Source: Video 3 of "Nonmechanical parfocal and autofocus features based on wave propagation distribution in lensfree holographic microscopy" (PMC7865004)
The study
The authors build a lensless holographic microscope (blue 467 nm LED, 100 µm pinhole, monochrome CMOS sensor) and test whether software alone can find the focus of each frame and so give an object's x, y and z position. They try it on a test target and on living cells in an incubator.

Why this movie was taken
It is the test on a living, unlabelled single-celled dinoflagellate, Prorocentrum minimum (cells about 17-25 by 14-23 µm, with two flagella), kept in artificial seawater in a petri dish at 20 °C. Left: grey-scale hologram image; grey level is light intensity, with no stain. The paper says the videos contain raw and reconstructed images; which is shown here at a given moment is not labelled. Rings around an object come from diffraction or reconstruction artefacts. Right: 3D plot for the tracked cell's position, axes in mm; z is distance from the sensor. Exposure was 0.1 s per frame; the frame interval and real duration are not given, and there is no scale bar.

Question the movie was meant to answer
How does the tracked cell's position change over time in x, y and z?

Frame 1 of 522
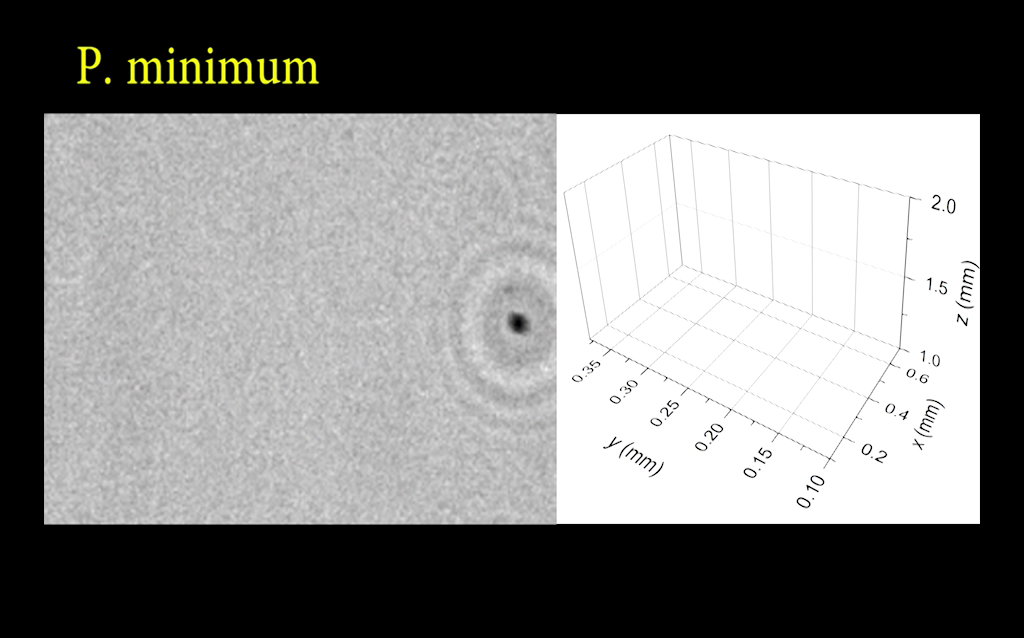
The system is one free-swimming cell of *Prorocentrum minimum*, a photosynthetic dinoflagellate enclosed by two cellulose plates, or valves. In this genus both flagella emerge at the anterior end: one beats lengthwise, while the other undulates around the front of the cell. Together they typically pull the cell forward while rotating it, giving a helical path. Such cells are usually slightly denser than seawater, so swimming lets them hold or change depth, and many dinoflagellates use it to follow light or nutrients. The experiment asks how this cell moves in x, y and z, with z measured from the sensor.

At the start, the cell lies alone near the edge of the field as a compact dark body. It is unstained, so the contrast comes from light absorbed and scattered by the cell; its chloroplast pigments, chlorophyll and peridinin, probably contribute because they absorb blue light well. The surrounding rings are diffraction, and the flagella are not resolved. The cell is not visibly smeared, but at about 100 µm/s it would travel only some 10 µm, less than its own length, during the 0.1 s exposure, so it could be swimming or resting. The plot is still empty, leaving its depth, heading and speed unknown.

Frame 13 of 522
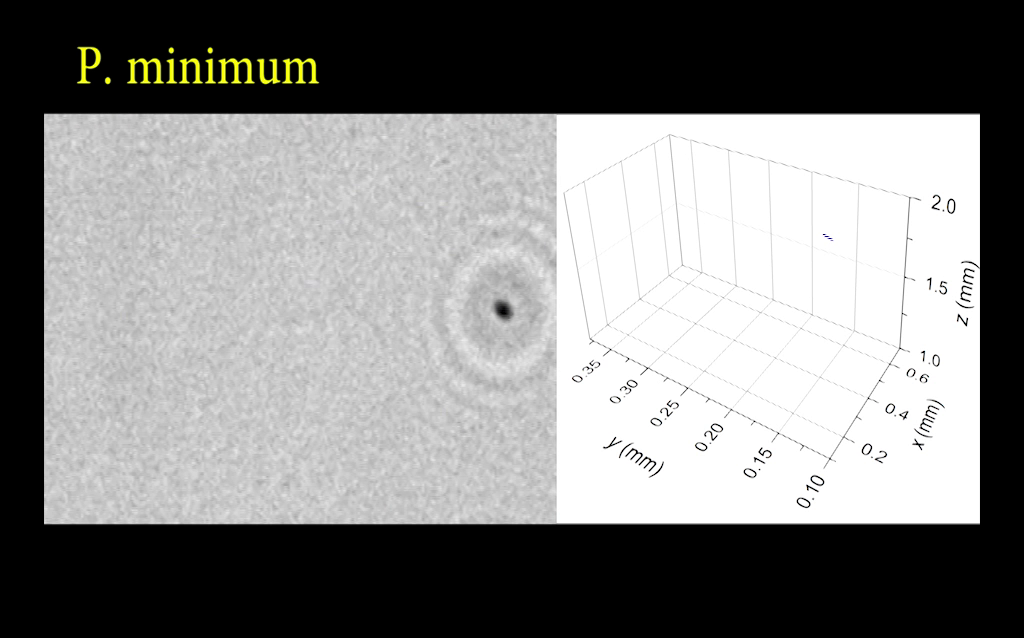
The cell has begun to travel, almost certainly under flagellar power. Over these 12 frames it moves once, by about one body length (roughly 19 µm), away from the nearby edge and into the field. The display is stretched about 1.2-fold along y, which makes the diffraction rings oval; allowing for that, the body is an oval of about 18-19 by 14 µm lying along this same diagonal, as expected if a *Prorocentrum* cell is pulled anterior-first by its flagella, although the anterior end itself cannot be identified here. Thermal jostling is too weak to carry so large a cell this far in a short recording, and sinking would mainly alter depth. A faint speck elsewhere in the water shifts a few micrometres the other way laterally, so a current carrying the cell inward is unlikely.

The track now starts as a very short line. Read against the tilted axes, it lies at high x and roughly 1.6-1.8 mm from the sensor, with no clear climb or descent yet. The path is too short to reveal a helix, and without a frame interval it gives no speed.

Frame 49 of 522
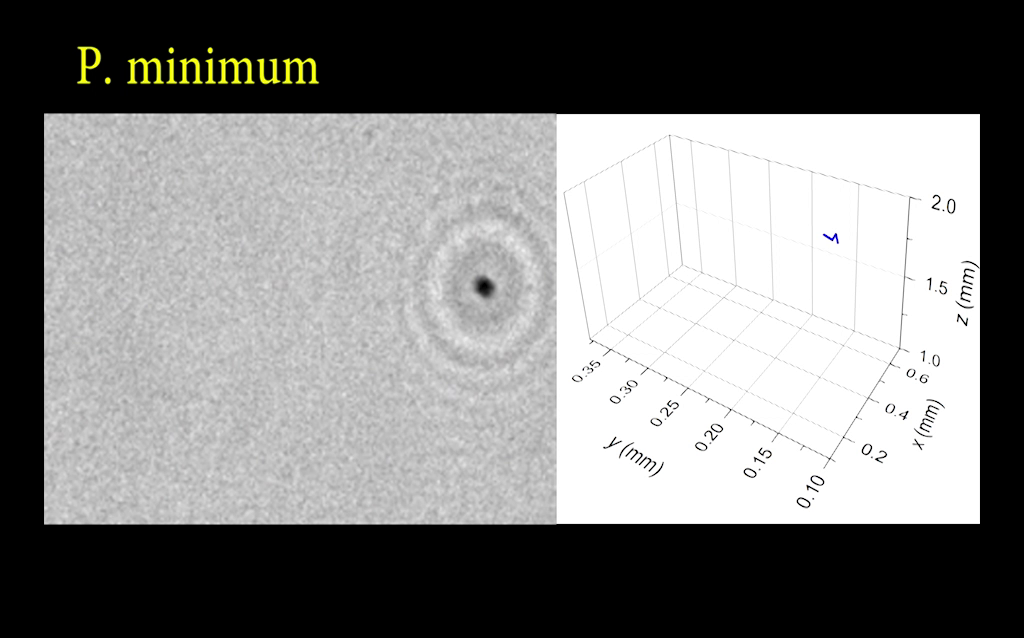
The cell keeps swimming on much the same diagonal, covering about 1.5 body lengths (roughly 27 µm) into open water, but it nearly stalls on the way. Each hologram is held for 12 frames, so the still stretches are repeats; the steps between new holograms are what count, and they are about 7, 3 and then 18 µm. If the holograms were taken at even intervals, the cell slowed and recovered, or swam briefly toward or away from the sensor. Its outline is shortest, about 16-17 µm instead of 19, at the two short steps, as an oval cell would look if tipped out of the image plane, so the second reading is favoured; a focus change could contribute. A faint speck still drifts slowly the opposite way laterally, so steady drift does not explain the advance.

The oval body also turns in the plane, first more across the field and then back toward its earlier angle. This looks like yaw, since much of the apparent rounding comes from the stretched display.

The track rises by about 50 µm and falls back over the next hologram while the lateral heading holds. That is two to three times the cell's usual lateral step, so one bend like this may well be autofocus error.

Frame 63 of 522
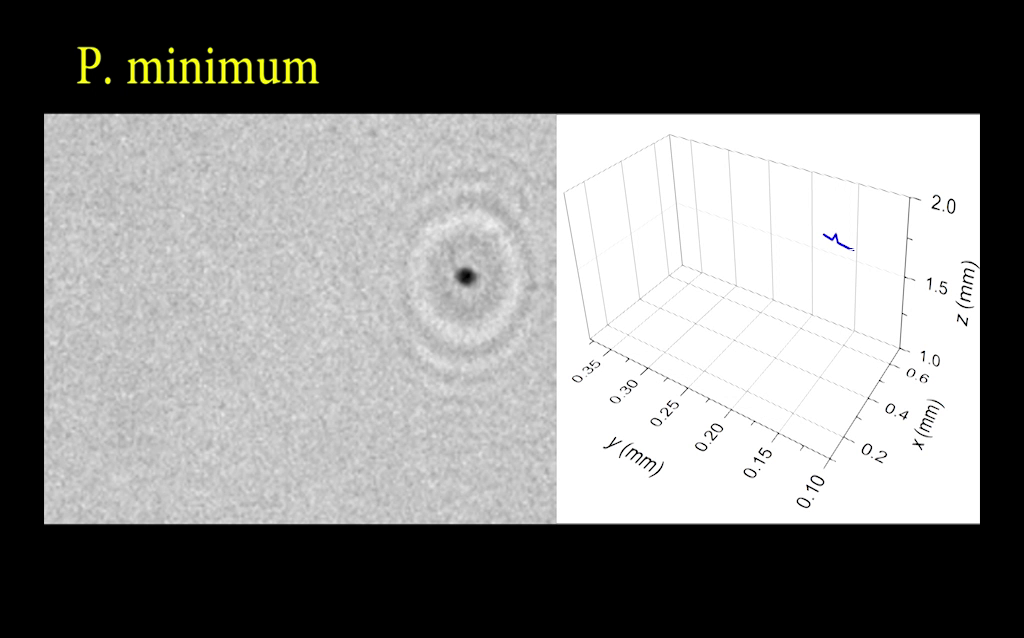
The cell keeps swimming into open water and advances once by about a body length (roughly 20 µm), but its course bends. The heading eases from about 40° to about 25° off the lateral axis, and the oval body's long axis swings the same way, from about 25° to under 10°. The cell therefore appears to steer as a whole body, pulled roughly along its long axis, with both flagella still giving full thrust. The outline looks rounder mainly because the display is stretched across this direction; its true proportions do not become rounder, so there is no sign of a roll. The stillness in the last frames is a repeated hologram, not a pause, and a faint speck drifting slowly the other way argues against transport by a current.

The new part of the track is nearly straight, and its slight downward slope on the plot can come from lateral travel alone, so no clear climb or sinking is visible. The bend seen earlier has not repeated, which gives no further support for a helix; it may have been autofocus error, or the next turn may not yet have come.

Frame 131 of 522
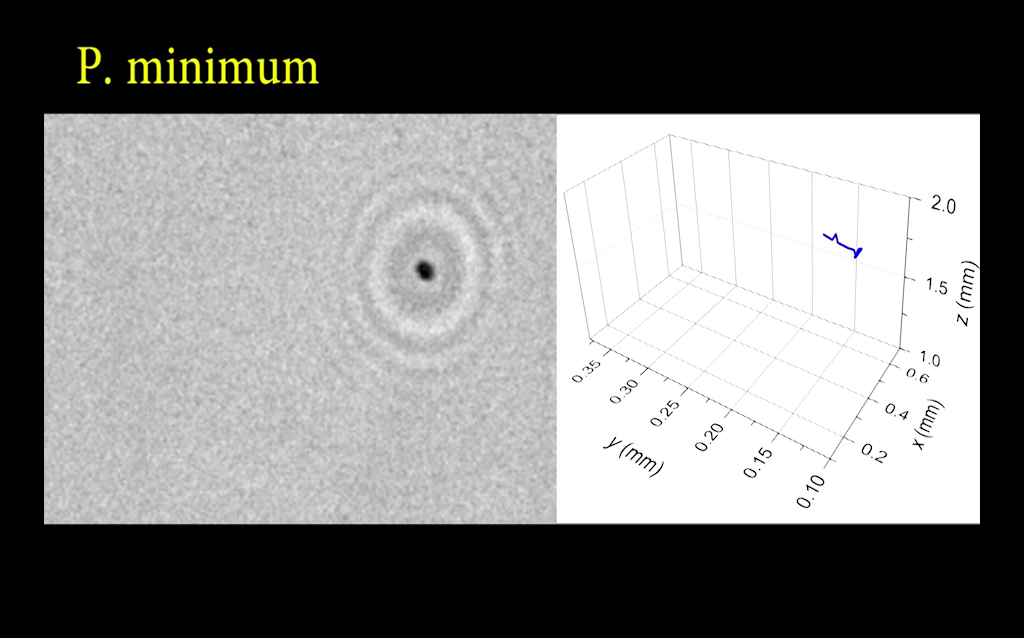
The cell changes course here, swimming on but no longer along its earlier diagonal. It covers about two body lengths (some 40 µm) net. It first steps forward about 16 µm, then veers sideways and slips back laterally by about a third of a body length, makes a short step of about 6 µm, and finally advances 12-15 µm at a time almost entirely along one lateral axis. The slip back is about as large as the steady drift of a faint speck in the water, so the cell probably made almost no lateral headway of its own at that moment and was carried by a slow current against its travel; reversed swimming is not needed. The stagger and new heading favour active swimming, with a changed flagellar beat or a tip out of the image plane.

The oval outline supports the tip, because it is shortest (about 16 µm) at the slip and lengthens again as full steps return. Its long axis also swings from near the lateral axis to one side and then to the other, ending oblique to the travel direction. The cell therefore yaws through the turn, though refocusing could contribute.

The track dips, turns up by about 50 µm, then partly doubles back. A rise is possible, but a jump this large between successive holograms exceeds the cell's usual step, which leaves autofocus error open.

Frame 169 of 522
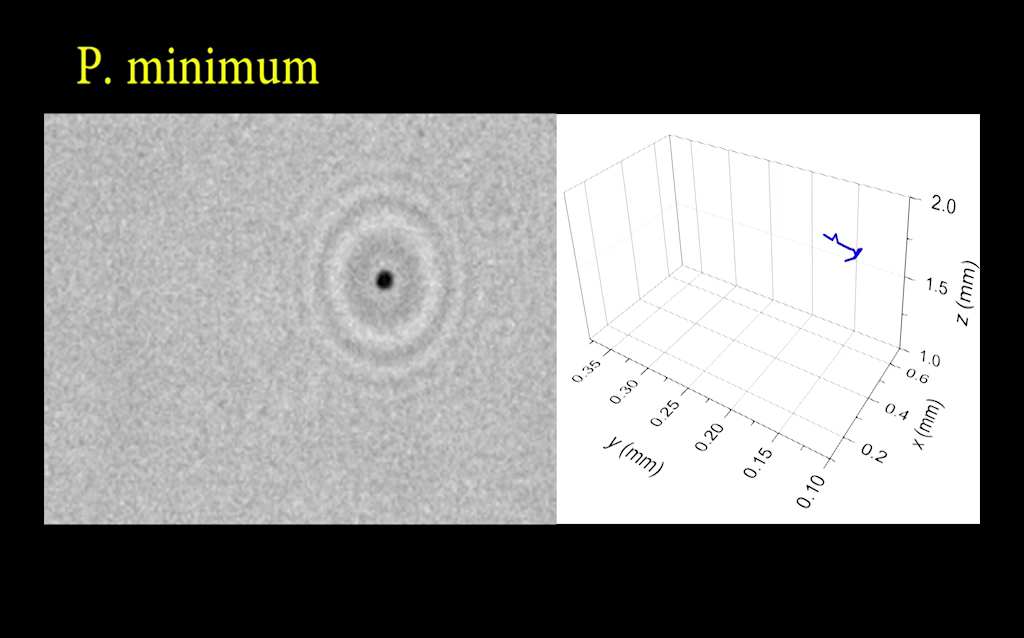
The cell settles onto its new course and swims nearly straight along one lateral axis, covering about two body lengths (roughly 40 µm). After a small shift, mostly sideways and about a quarter of a body length, it advances in three nearly equal steps of about 14-16 µm. Both flagella are therefore probably beating steadily again after the earlier stagger. Between steps the image is unchanged down to its background grain, so the halts are repeated holograms.

The oval body swings as it goes: its long axis passes from about 30° on one side of the course, through alignment, to about 15° on the other side. The path itself stays within about 10° of straight. This looks like the body yawing back into line after the stagger and slightly past it. The true proportions show no consistent trend, so the round look in mid-interval comes mostly from the stretched display and is not evidence of a roll. No matching sideways sway of the path is visible, so any helix is either narrower than the tracking can resolve or sampled too sparsely.

The track gains a short limb away from its last bend. Lateral travel accounts for its downward slope, so neither climbing nor sinking is clear.

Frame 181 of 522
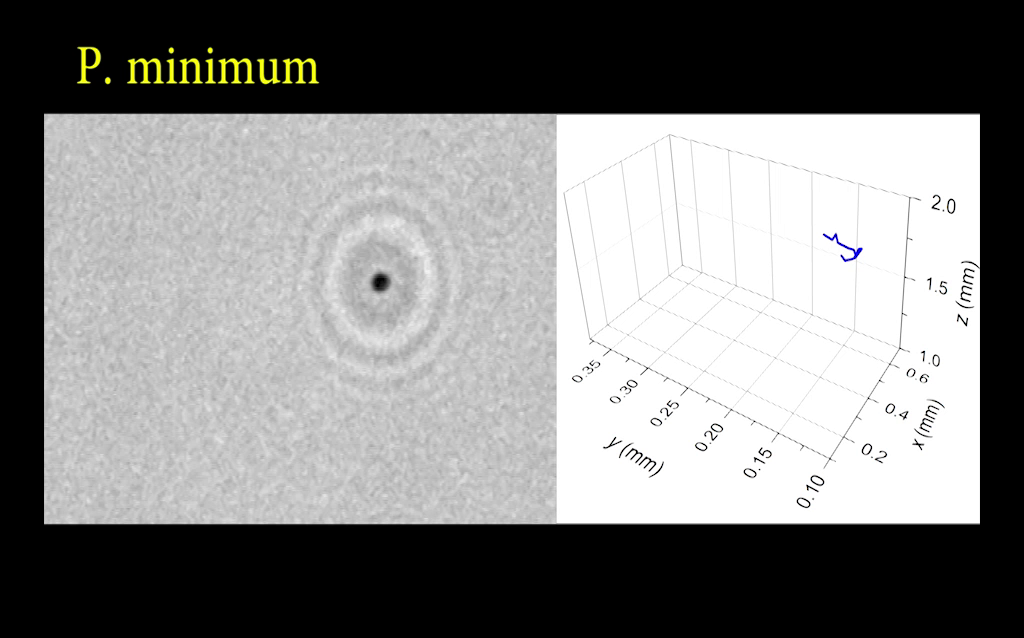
The cell makes only a small move this time, about a quarter of a body length (roughly 5 µm), at about 20° to the lateral axis it had been following. A faint speck in the water drifts about 5 µm the other way, so the cell is still swimming against a slow current, but at perhaps half its recent rate. It has either slowed, as a brief change in flagellar beat would cause, or turned part of its motion out of the image plane.

The outline does not decide between these. It is not shortened as it would be by a strong tip toward the sensor, and its long axis stays within about 10° of the recent course.

The track hooks upward in this interval, but it runs slightly behind the hologram, and the hook belongs to the full step before this one. It therefore gives no evidence that the short step was a climb. The hook amounts to about 50 µm, more than the cell's usual lateral step, so autofocus error is at least as likely as a real rise.

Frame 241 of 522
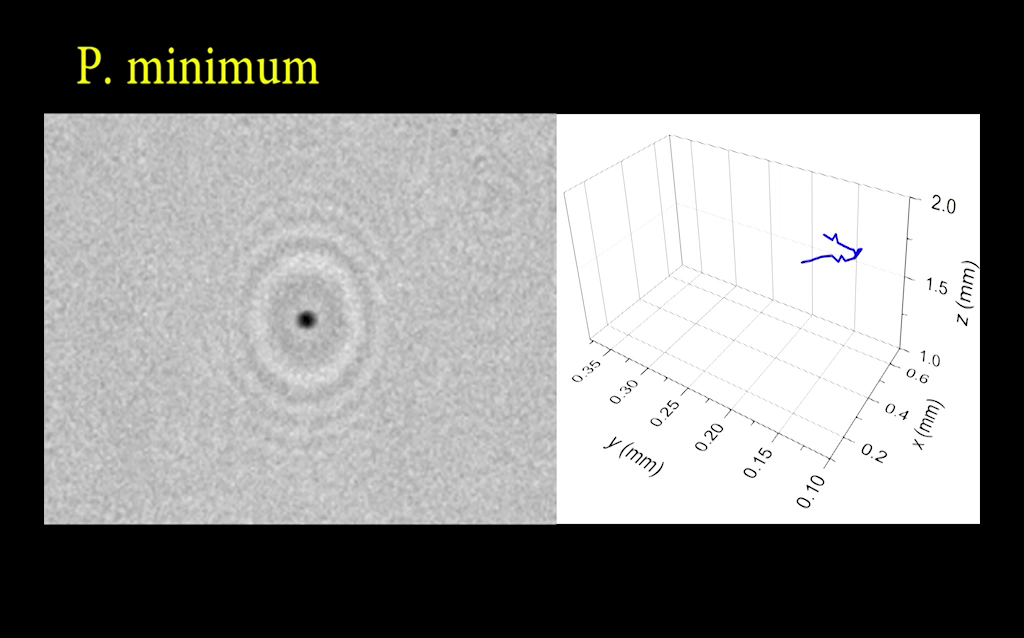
The cell resumes sustained swimming, covering about four body lengths (roughly 80 µm) further across open water. After an initial repeated hologram, it makes five similar steps of about 14-18 µm, so the small move before this was a brief slowing, an out-of-plane step or uneven sampling, not the start of a stop. Both flagella are probably beating steadily.

Its path bends smoothly: the heading swings from about 17° to 32° off the lateral axis, then back to about 9°. The oval body swings with it, its long axis going from about 13° to 35° and back to almost zero, so the cell stays aligned with its own path. That is expected of a cell pulled anterior-first, and it shows that the round-oblique-round look of the outline is mainly the body turning in the plane of a stretched display. The true proportions change little, so rolling cannot be read from them. Linked sway of body and path is the best hint so far of a helical path seen from the side, but one partial cycle cannot establish it, and a gentle turn would look similar.

The track gains a long, fairly smooth limb that lateral travel largely explains. The apparent rise has not continued; a slight descent is possible, though within plausible autofocus error.

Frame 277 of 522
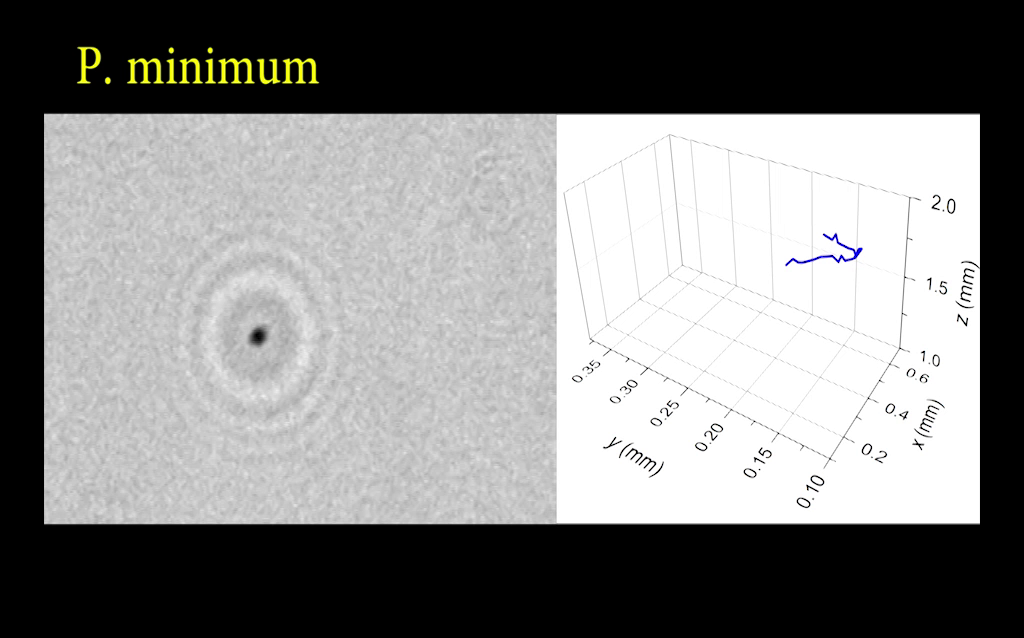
The cell keeps swimming across open water at close to its recent pace, covering about 2.5 body lengths (roughly 50 µm) in three steps of about 16-18 µm, separated by repeated holograms. Even spacing between distinct holograms fits steadily beating flagella. Its heading turns progressively, from almost straight along the lateral axis to a little under 30° off it, so this is a smooth curve unlike the earlier abrupt stagger.

As it curves, the oval body turns with it, its long axis swinging from near the lateral axis to about 30°, slightly ahead of the path. A cell that points its anterior end into the turn and is then pulled along it would do this. The outline keeps nearly the same proportions, so its oblique look comes from this yaw and not visibly from a roll. The swing repeats the one seen just before, modestly strengthening the case for helical swimming; a gradual turn remains possible because the heading has not swung back.

The track gains a small rise and fall of about 40 µm. Lateral turning or autofocus error could produce it, so no sustained depth change is established.

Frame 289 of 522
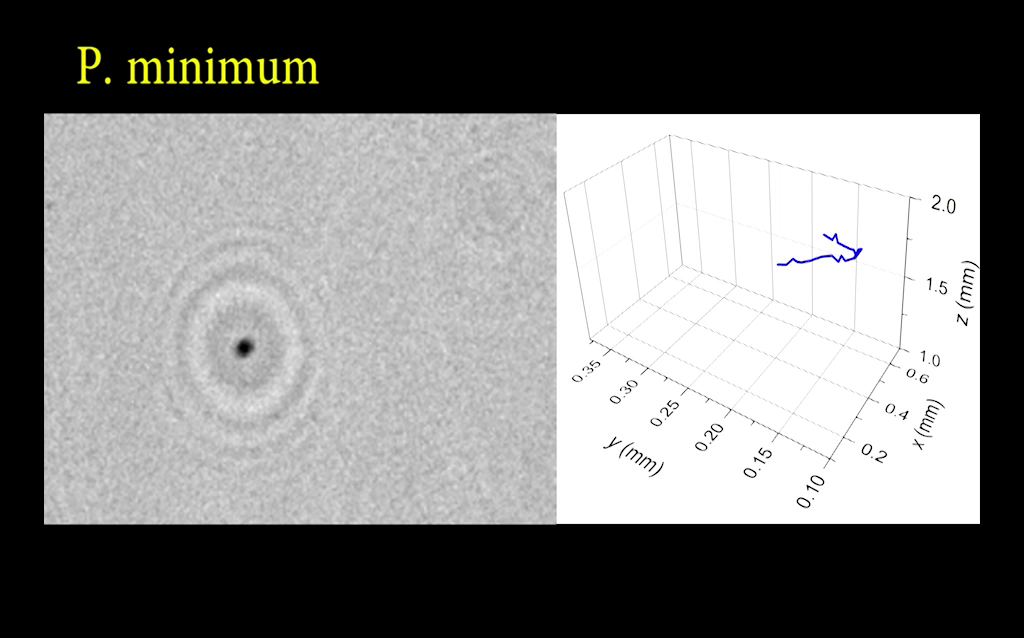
The cell continues its gradual turn while swimming at about the same pace. Its image is unchanged for most of the interval, then advances once by about a body length (roughly 17-18 µm), matching its recent steps. This heading is about 35° off the earlier lateral axis, compared with a little under 30° before, so both flagella are probably still beating steadily along a curved path. The heading has yet to swing back, so a wide helical loop and a simple turn remain equally possible.

The body axis, however, has already begun to swing back, from about 30° to about 20°, while its proportions stay much the same. In the last swing the body and path turned back together, so the cell may be starting to steer toward its old axis. The outline looks rounder mainly because of this turn within a stretched display; softer focus could contribute.

The track gains a short, nearly level limb. If the turn carries the cell toward higher y, that lateral motion alone could explain the levelling on this tilted plot, so the cell shows no clear climb or descent here.

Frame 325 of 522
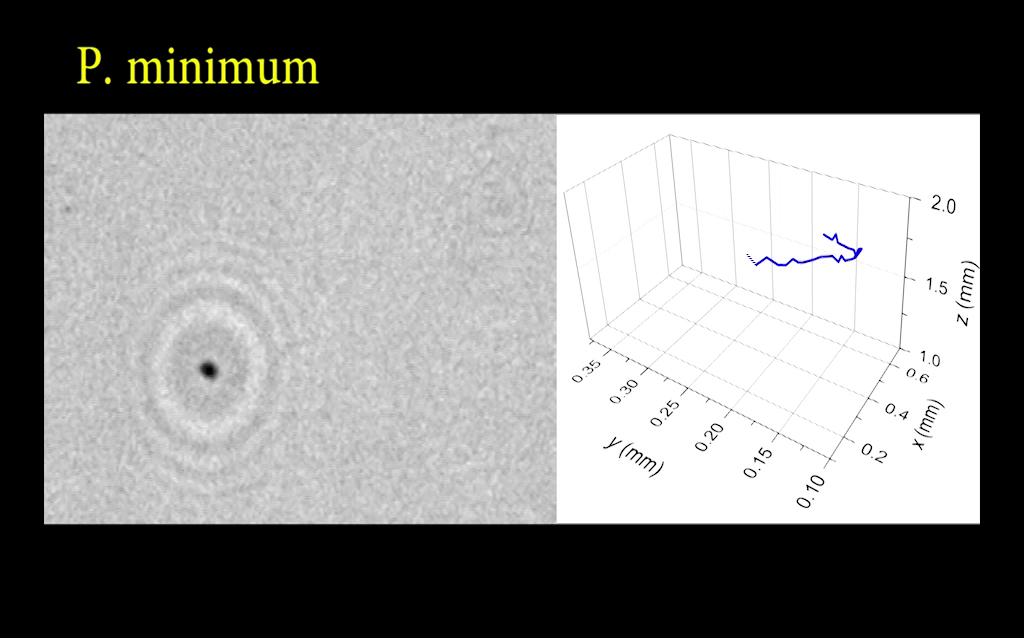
The cell keeps swimming across open water, covering about two body lengths (roughly 40 µm), but its lateral progress drops at the end. It makes two steps of about 18 and 15 µm, then one of only about 7 µm. The heading eases back from about 35° to about 20° off the earlier lateral axis, completing a second swing of the course, then jumps to about 40° on the short last step.

The oval body swings back ahead of the path during the longer steps, becoming aligned with the lateral axis. At the short step it has gone past it to about 20° on the other side, well off the direction of travel. Up to here body and path had turned together, so this mismatch suggests a disturbed stroke or a turn out of the image plane. The cell also still has a slow current to swim against, shown by a faint speck drifting the other way, and any loss of thrust would show at once as lost headway.

The track falls, then begins an upward hook. Because it runs behind the hologram, the hook belongs to the full step before the short one, and at 60-70 µm it is several times the cell's usual step. Autofocus error is therefore likely, and the hook should not be tied to the slowing.

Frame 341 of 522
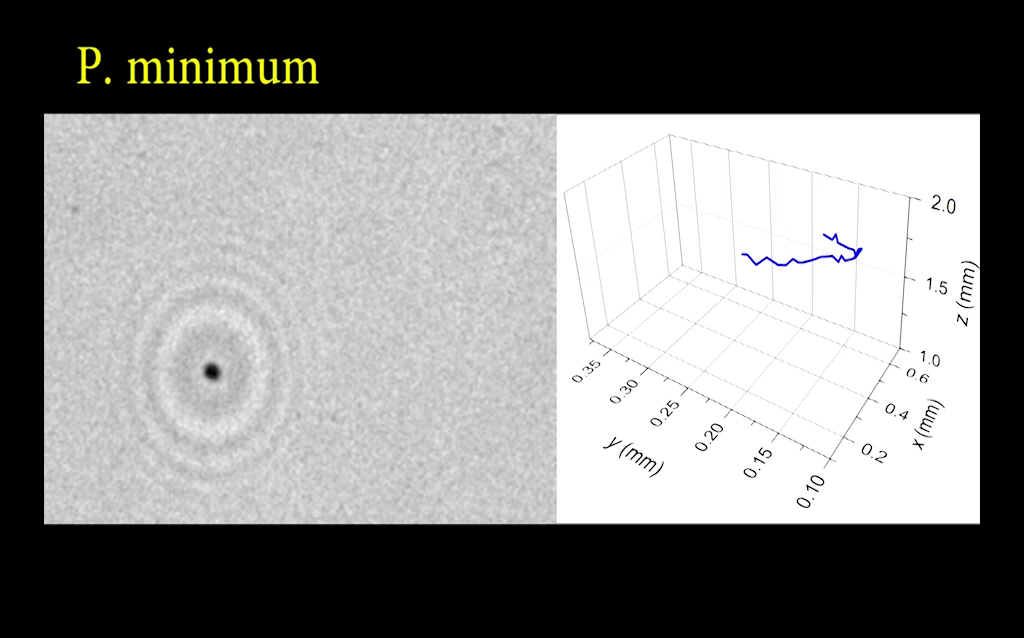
The cell almost stops making headway and is carried slightly backward. Its hologram repeats for most of the interval, then the cell shifts once by about 4 µm, partly against its earlier travel. The faint speck in the water drifts the same way by a little more, as it has been doing steadily, while fixed dust patterns stay in place, so this is a slow current and not a shift of the image. Measured against the water, the cell still edges forward by a few micrometres, so reversed flagellar beating is not needed; the flagella have slowed, or the cell is swimming mostly toward or away from the sensor.

The outline favours the second reading. At about 16 µm it is among the shortest seen, as an oval cell would look when tipped out of the image plane, and as at the earlier stalls. Its long axis remains about 20° to the other side of its previous course. A focus change could contribute.

The track completes its upward hook, then gains a very short, almost level limb, so no rise continues. The plot's y axis is greatly stretched relative to x and z, so small sideways moves produce part of such bends, and the remaining jumps of about 50 µm between successive holograms are too large for a cell that usually covers 15-20 µm.

